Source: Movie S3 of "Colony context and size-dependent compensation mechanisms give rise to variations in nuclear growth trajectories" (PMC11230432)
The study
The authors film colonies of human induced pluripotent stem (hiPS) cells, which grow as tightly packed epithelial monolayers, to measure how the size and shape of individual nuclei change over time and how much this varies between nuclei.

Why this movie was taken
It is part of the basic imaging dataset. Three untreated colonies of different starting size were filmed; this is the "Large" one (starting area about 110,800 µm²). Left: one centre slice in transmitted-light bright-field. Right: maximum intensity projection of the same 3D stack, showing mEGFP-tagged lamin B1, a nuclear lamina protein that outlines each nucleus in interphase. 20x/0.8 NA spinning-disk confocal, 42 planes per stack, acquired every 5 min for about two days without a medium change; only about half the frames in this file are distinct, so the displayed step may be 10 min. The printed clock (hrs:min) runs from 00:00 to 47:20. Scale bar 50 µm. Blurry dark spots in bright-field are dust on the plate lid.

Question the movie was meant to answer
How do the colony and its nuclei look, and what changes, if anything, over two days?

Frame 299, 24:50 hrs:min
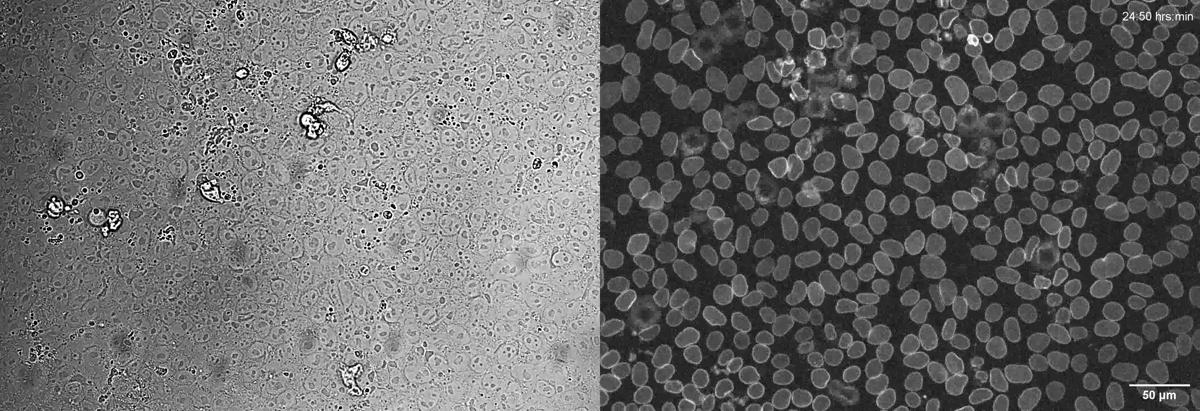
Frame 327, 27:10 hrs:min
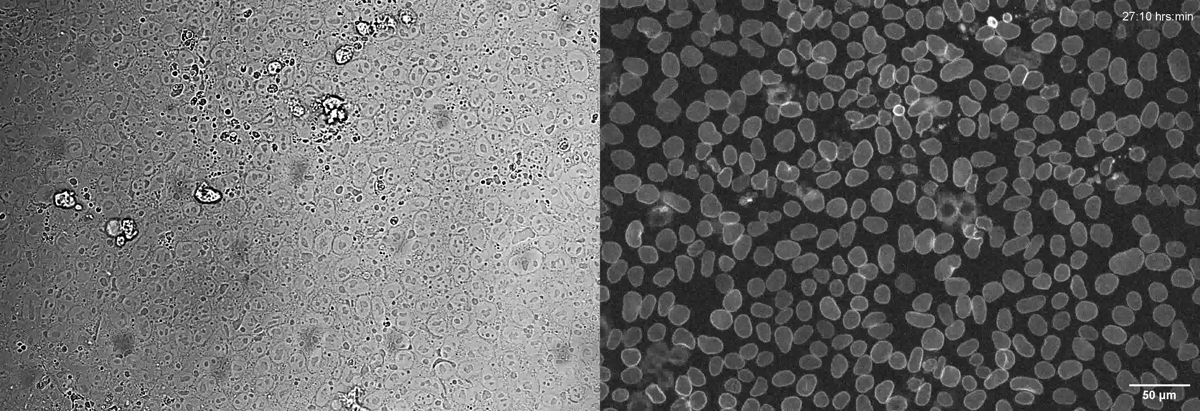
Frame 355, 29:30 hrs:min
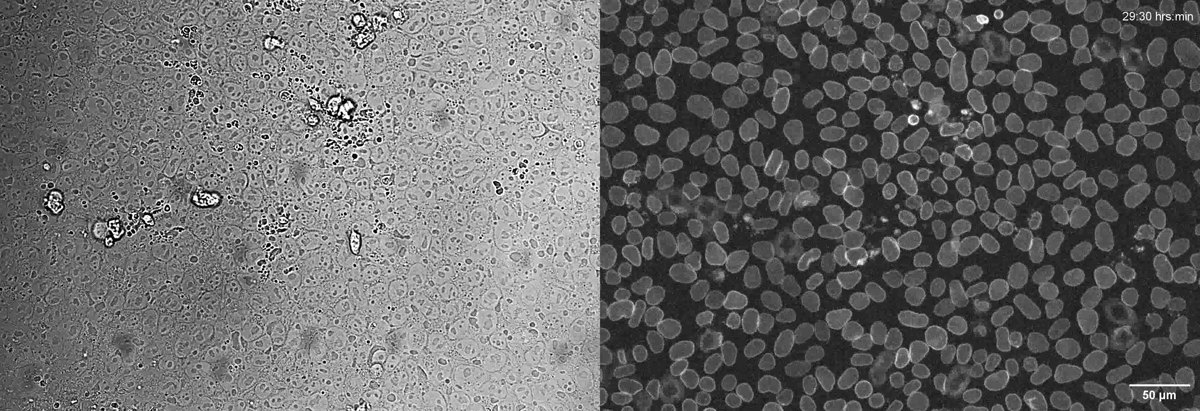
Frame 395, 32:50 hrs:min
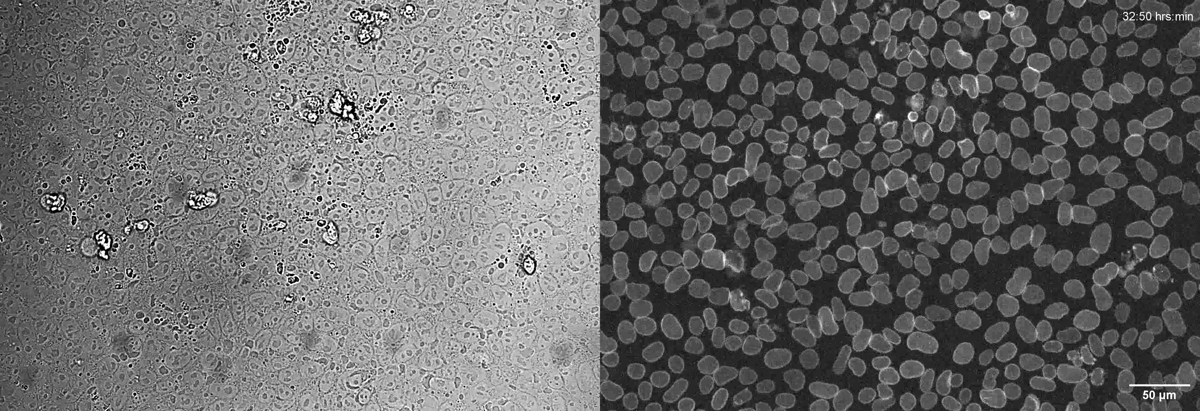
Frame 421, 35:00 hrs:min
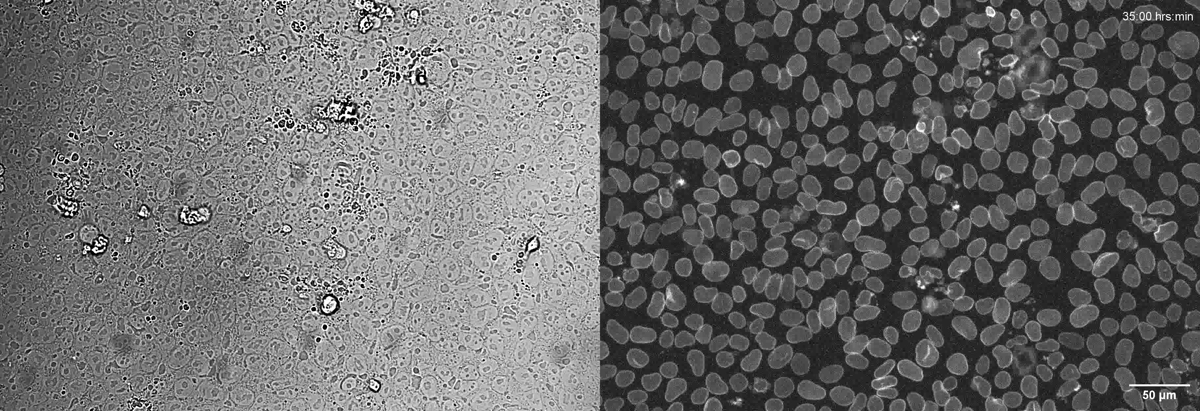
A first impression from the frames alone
A paired-nucleus cell, probably binucleate, seems to enter one joint mitosis. Two nuclei stay pressed together along a straight, intense lamin B1 border in every close-up from 24:20 to 32:50, over 8 h, while their neighbours rearrange. At the same tracked position at 33:45 lies a large, bright, apparently two-lobed crumpled lamina, and at 35:00-35:05 one wide haze around a dark centre. Small irregular nuclei lie nearby by 36:30. Two separate cells would be expected to shift relative to each other and form two hazes. Inference: the cell failed cytokinesis, both nuclei broke down together, and the chromosomes joined one spindle. That would show a route to the giant, probably polyploid nuclei, whose source the notes leave open. A second, smaller patchy haze lies just below at 35:00, so two synchronous sister cells are not excluded.

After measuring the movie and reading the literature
Separated sister nuclei reunite and apparently divide together
In untreated human stem-cell colonies, one fully followed pair of sister nuclei that had moved apart after division came back together hours later, broke down within the same five minutes and left just two outsized nuclei, as if both had shared one mitosis; two other sister pairs look similar but their outcomes are less clear.

No membrane, DNA or spindle label exists in these movies, so a shared cell and a single spindle are inferred. With that limit, the first reader's pair is real and its history is more surprising than proposed.

The two nuclei are sisters, born at frame 201. They do not start as a tight pair. They move about 25 um apart, stay there for over two hours, then close within about half an hour and meet at frame 277. After 10.6 h in contact both are intact at 405 and both crumpled at 406. Two dark zones become one hole in one haze, which lasts to an anaphase-like figure at 425.

Three measurements separate this from an ordinary division. The haze holds 2.6 times the usual lamin signal, above all 70 ordinary mitoses measured, although nearby debris may add to it. Re-formation takes about 110 min, matched by 6 of 355 others. Only two daughters form, and at matched age they are the two largest of 1,146 nuclei. At frame 480 they rank 16th and 10th of 460, so large nuclei also arise otherwise. Both later collapse in a dying area.

Two more sister pairs resemble it, making three candidates in about 383 sister-like pairs from two colonies. One pair in the same colony reached about 50 um apart before meeting and breaking down together into one haze with 2.1 times the usual signal, but its daughters are unreadable. One in the Medium colony also formed one haze, but left about four nuclei. That fits a multipolar division, but equally two separate ones.

Controls limit the claim. Several other touching pairs that broke down together made two hazes with two holes. A bright border means little, since another sister pair has one and only one nucleus divides. Bright-field shows a line along the contact, but similar edges appear between control nuclei.

I conclude that case 1 is most likely one shared mitosis. How the sisters came to share a cell is untested. Late reopening of an unfinished division is my preferred route, since mouse pluripotent sisters can stay bridged long after division. Immediate failure, fusion and synchronous separate divisions remain possible.

The text passages, Figures 1-4 and 7, and Figure S6 do not report it. Joint mitosis of binucleate cells is known elsewhere (abstract). What is left as new is the separation and reunion. A membrane marker and labelled chromosomes would decide it; a border or two spindles would refute it.

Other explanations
Probabilities are for case 1 and, with the 40% above, add to 100%.
1. Immediate cytokinesis failure, binucleate from birth, nuclei wandering within one cell: 25%. For: granular cytoplasm without an obvious line between them at 256-272. Against: 25 um separation; in case 2, 50 um with another nucleus roughly between at frame 363, though cells can overlap in height.
2. Fusion of fully separated sisters: 15%. For: long separation. Against: no membrane evidence, and nothing explains why only sister pairs were found.
3. Two separate sister cells dividing in synchrony, hazes overlapping in projection: 18%. For: sister timing is correlated (Fig. 7F, r=0.41); unresolved bright-field line; case 3's four nuclei. Against: one hole, only two daughters, both outsized.
4. Tracking artefact: 2% for case 1, seen in raw frames and in the authors' tracks. Less secure for case 2, checked in sampled frames.

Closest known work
Nearest opened: PMC7594744 (passages; abstract). Mouse ES sisters stay connected by cytoplasmic bridges long after division. Same: delayed separation of pluripotent sisters. Differs: mouse; no reopening or joint mitosis in what I read.

PMC6411485 (opened by passages): untreated human PSCs have over 30% abnormal mitoses; tetraploid cells follow Aurora B inhibition, then multipolar division and death. Differs: tetraploidy is drug-induced and sisters are not traced.

PMC5355243 (abstract only): binucleate cells from failed cytokinesis enter bipolar or multipolar mitoses after asbestos exposure. Same: binucleate cell to joint mitosis. Differs: exposed somatic cells.

PMC13147676 (abstract only): spontaneous genome doubling through binucleated mouse fibroblasts.

LEFT AS NEW: only the history, sisters about 25 um apart for over two hours, then reunited and apparently sharing a mitosis, in untreated human iPS colonies (1 followed through, 2 candidates).

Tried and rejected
- Bright flat lamin border as a sign of a binucleate cell: rejected by pair 1495/1496.
- Small fragments at 36:30 as products of the pair: they trace to neighbours.
- Movie S6 was first treated as having square pixels. It is squeezed vertically; full-stretch mask correlation is 0.83, and 0.88 for Medium. Distances and areas were corrected. The 130-frame contact outlier of a check became 27 frames, among the top four only, and is not used.
- Offset-only registrations were wrong.
- The first mitosis-length comparison was capped at 14 frames; repeated with a 40-frame limit, 6 of 355 are as long as case 1.
- The first area comparison used 450 selected sisters; repeated on all 1,146 tracks born in the movie.
- Bright-field line as evidence for or against a border: not decisive.
- Case 3's haze was not measured.

